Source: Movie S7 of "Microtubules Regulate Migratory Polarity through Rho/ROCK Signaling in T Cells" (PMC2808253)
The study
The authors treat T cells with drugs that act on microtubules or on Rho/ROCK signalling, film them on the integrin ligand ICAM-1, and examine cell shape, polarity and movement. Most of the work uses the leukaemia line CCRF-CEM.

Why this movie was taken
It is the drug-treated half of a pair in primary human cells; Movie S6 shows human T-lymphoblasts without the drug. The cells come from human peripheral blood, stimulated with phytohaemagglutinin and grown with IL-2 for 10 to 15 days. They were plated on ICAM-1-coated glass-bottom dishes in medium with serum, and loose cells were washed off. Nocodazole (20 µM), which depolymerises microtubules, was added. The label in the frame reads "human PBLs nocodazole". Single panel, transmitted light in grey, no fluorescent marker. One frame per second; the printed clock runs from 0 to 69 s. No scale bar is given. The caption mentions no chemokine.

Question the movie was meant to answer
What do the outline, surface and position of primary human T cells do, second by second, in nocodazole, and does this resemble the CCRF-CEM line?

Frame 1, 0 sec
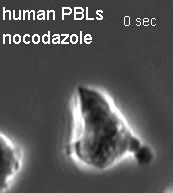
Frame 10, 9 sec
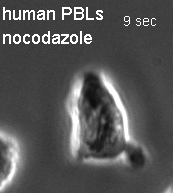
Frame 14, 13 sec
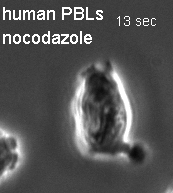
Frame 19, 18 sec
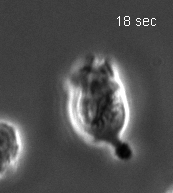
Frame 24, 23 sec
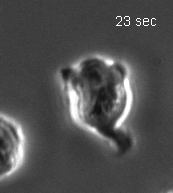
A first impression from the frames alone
The tail advances in bursts, and each burst coincides with the knob and neck merging into one thick tail. Seen: from 0 to 19 s the body advances while the knob moves mostly sideways and hardly along the axis. At 21-25 s knob and neck merge into a thick tail, and the tail end then draws forward until about 29 s. A round knob on a narrow neck re-forms and the tail pauses at 29-33 s. At 34-35 s the tail thickens again and is drawn forward until about 38-39 s. The notes describe the two merges but do not link them to tail advance. Inference: the neck may work like a valve, with load building while it is pinched; when it relaxes, the rear cortex draws tail cytoplasm and membrane forward. Uropod retraction by myosin II is established, but a pinch-and-release cycle without microtubules would be a more specific mechanism. There are only two cycles, and the second is defocused.

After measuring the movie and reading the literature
Uneven tail retraction without a proven pinch-release valve
In one drug-treated human T cell the rear knob moves forward unevenly, and in one of two proposed cycles this coincides with a visibly thicker neck, but the other cycle is spoiled by a focus change and the cell's largest tail step comes with the neck pinched, so a pinch-and-release valve is not shown.

The claim needs five tests. Frame-by-frame timing was run and did not support it. A usable second cycle was sought and is spoiled by focus. Fixed-focus z-stacks, myosin or adhesion imaging, and a second treated human cell cannot be had from these movies. Everything below is one cell and one usable cycle of two.

This human T-lymphoblast, filmed in nocodazole, trails a dark knob on a neck. It resembles the small protrusions the source paper stained for ICAM-3, CD44 and phospho-ERM in treated CCRF-CEM cells; the identity is inferred, since S7 has no marker.

The uneven advance is seen. Along the vertical the knob hardly moves for 10 s, then rises at 0.71 px/s (10-20 s), 2.22 (20-26 s), 0.62 (29-33 s) and 3.69 (33-36 s). During the first merge the knob elongates, the neck widens from about 8.5 to 11-11.8 px, and a bright gap returns at 28-31 s. Relative to the neighbouring cell the knob also moves fast and then stays flat.

The wider rule fails in this cell. The largest knob step, 28-29 s, comes with the neck pinched. Shortening runs at 1.3-1.5 px/s before and after pinching. Total knob speed is 2.37 px/s before merging, 2.43 during and 3.61 after, so the pause is vertical only. The second merge sits in a field-wide focus change. Width and speed are not correlated above chance (r=0.32, p=0.31); the test would find a coupling of one noise SD in 78% of runs and half an SD in 22%.

Some measurements go against my own reading. Knob and body move together at 20-26 and 28-29 s, but not at 0-10, 26-28 or 33-36 s. Gap brightness correlates in the direction the first reader expects (r=-0.58, p=0.10) and more when it leads by 3 s (no null run). The untreated human rear is steadier, CV 0.32 against 0.98; with one cell each, a drug effect is neither shown nor excluded. Shared field motion is suggested at two steps but not by whole-series registration.

The best reading, about 0.60, is irregular retraction of a transient knob on a turning cell, its cause untested. The nearest paper opened is the source, which reports such protrusions forming and retracting in CCRF-CEM cells. What remains new is a one-second view of one such event in a primary cell. Phasic uropod retraction is already reported in 3D T cells. Figs 1, 2, 4 and S1 were opened; Figs 3 and 5-10 were not.

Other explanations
1. Focus, height and shared field motion make most of the pattern (about 0.20). For: focus change at 32-35 s covers cycle 2; width follows paleness; neighbour steps at 22-23 and 28-29 s. Against: the elongated knob at 24-27 s looks like a true shape change; whole-series registration agrees weakly.
2. Travelling cortical constriction as in shape oscillation without microtubules (about 0.10). For: neck opens then closes; the paper shows nocodazole raises RhoA activity. Against: one opening and closing, no period, no myosin label.
3. Valve with stored load (about 0.05). For: 20-26 s; gap filling precedes advance by about 3 s (no null). Against: largest knob step and continued shortening with the neck pinched; no correlation above chance; no load readout.
4. Adhesion release under the tail, neck shape passive (about 0.05). For: the knob lags the body at 0-10 s, then catches up. Against: no direct evidence; needs interference reflection.

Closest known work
Nearest opened: PMC2808253 (source). Same: drug, ligand, transient uropod-like protrusions that retract. Differs: reported for CCRF-CEM at 15 s per frame; no neck width or tail timing. What is left as new is only a one-second description of one knob thickening, advancing and re-pinching once in a primary cell.
PMC9090490 (passages opened): cytotoxic T cells in 3D collagen, run-mode shape oscillation about every 100 s, with front-widening and uropod retraction. Same: phasic retraction. Differs: no nocodazole in the passages read, slower, no neck measure.
PMC2705188 (opened, but my words hit only its references): abstract says microtubule loss makes cells contract through RhoA; cites Paluch 2005 (shape oscillations) and Pletjushkina 2001 (cortical oscillations after microtubule depolymerisation), neither opened.
Abstract only: PMC7265309 (local microtubule depolymerisation triggers RhoA/Lfc contractility and retraction of protrusions in dendritic cells); PMC3808352 (FLNa-RhoA-myosin uropod retraction in neutrophils); PMC4275901 (myosin II cortical force fluctuations in suspended fibroblasts).
Lead from memory, not found: Bornens 1989, periodic constriction in nocodazole-treated lymphoblasts; the source cites KE-37 work, perhaps the same.

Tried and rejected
Background speck as drift reference: tracking wandered, probably optics dirt. First body mask and neck profile failed; rebuilt in a check, but its neck width gave zeros under the halo and was replaced by half-level width and axial brightness, where knob width is still erratic in some frames. Body-mask centre rejected after 17 s because the mask is clipped at y=54; dark-texture centre used, doubtful after 31 s. S5 automatic neck width failed, and its lobe width (77 px at 20 s to 17 px at 70 s, row 174) also falls because the lobe shifts upward, so it no longer serves as a test of the valve. S6 track: 60 s outlier; a check uses 8-58 s, with whole-pixel edges, so its small pulses may partly be digitisation. My earlier statement that pulsing in the untreated rear makes this ordinary is withdrawn in that form, because the CV is lower there.

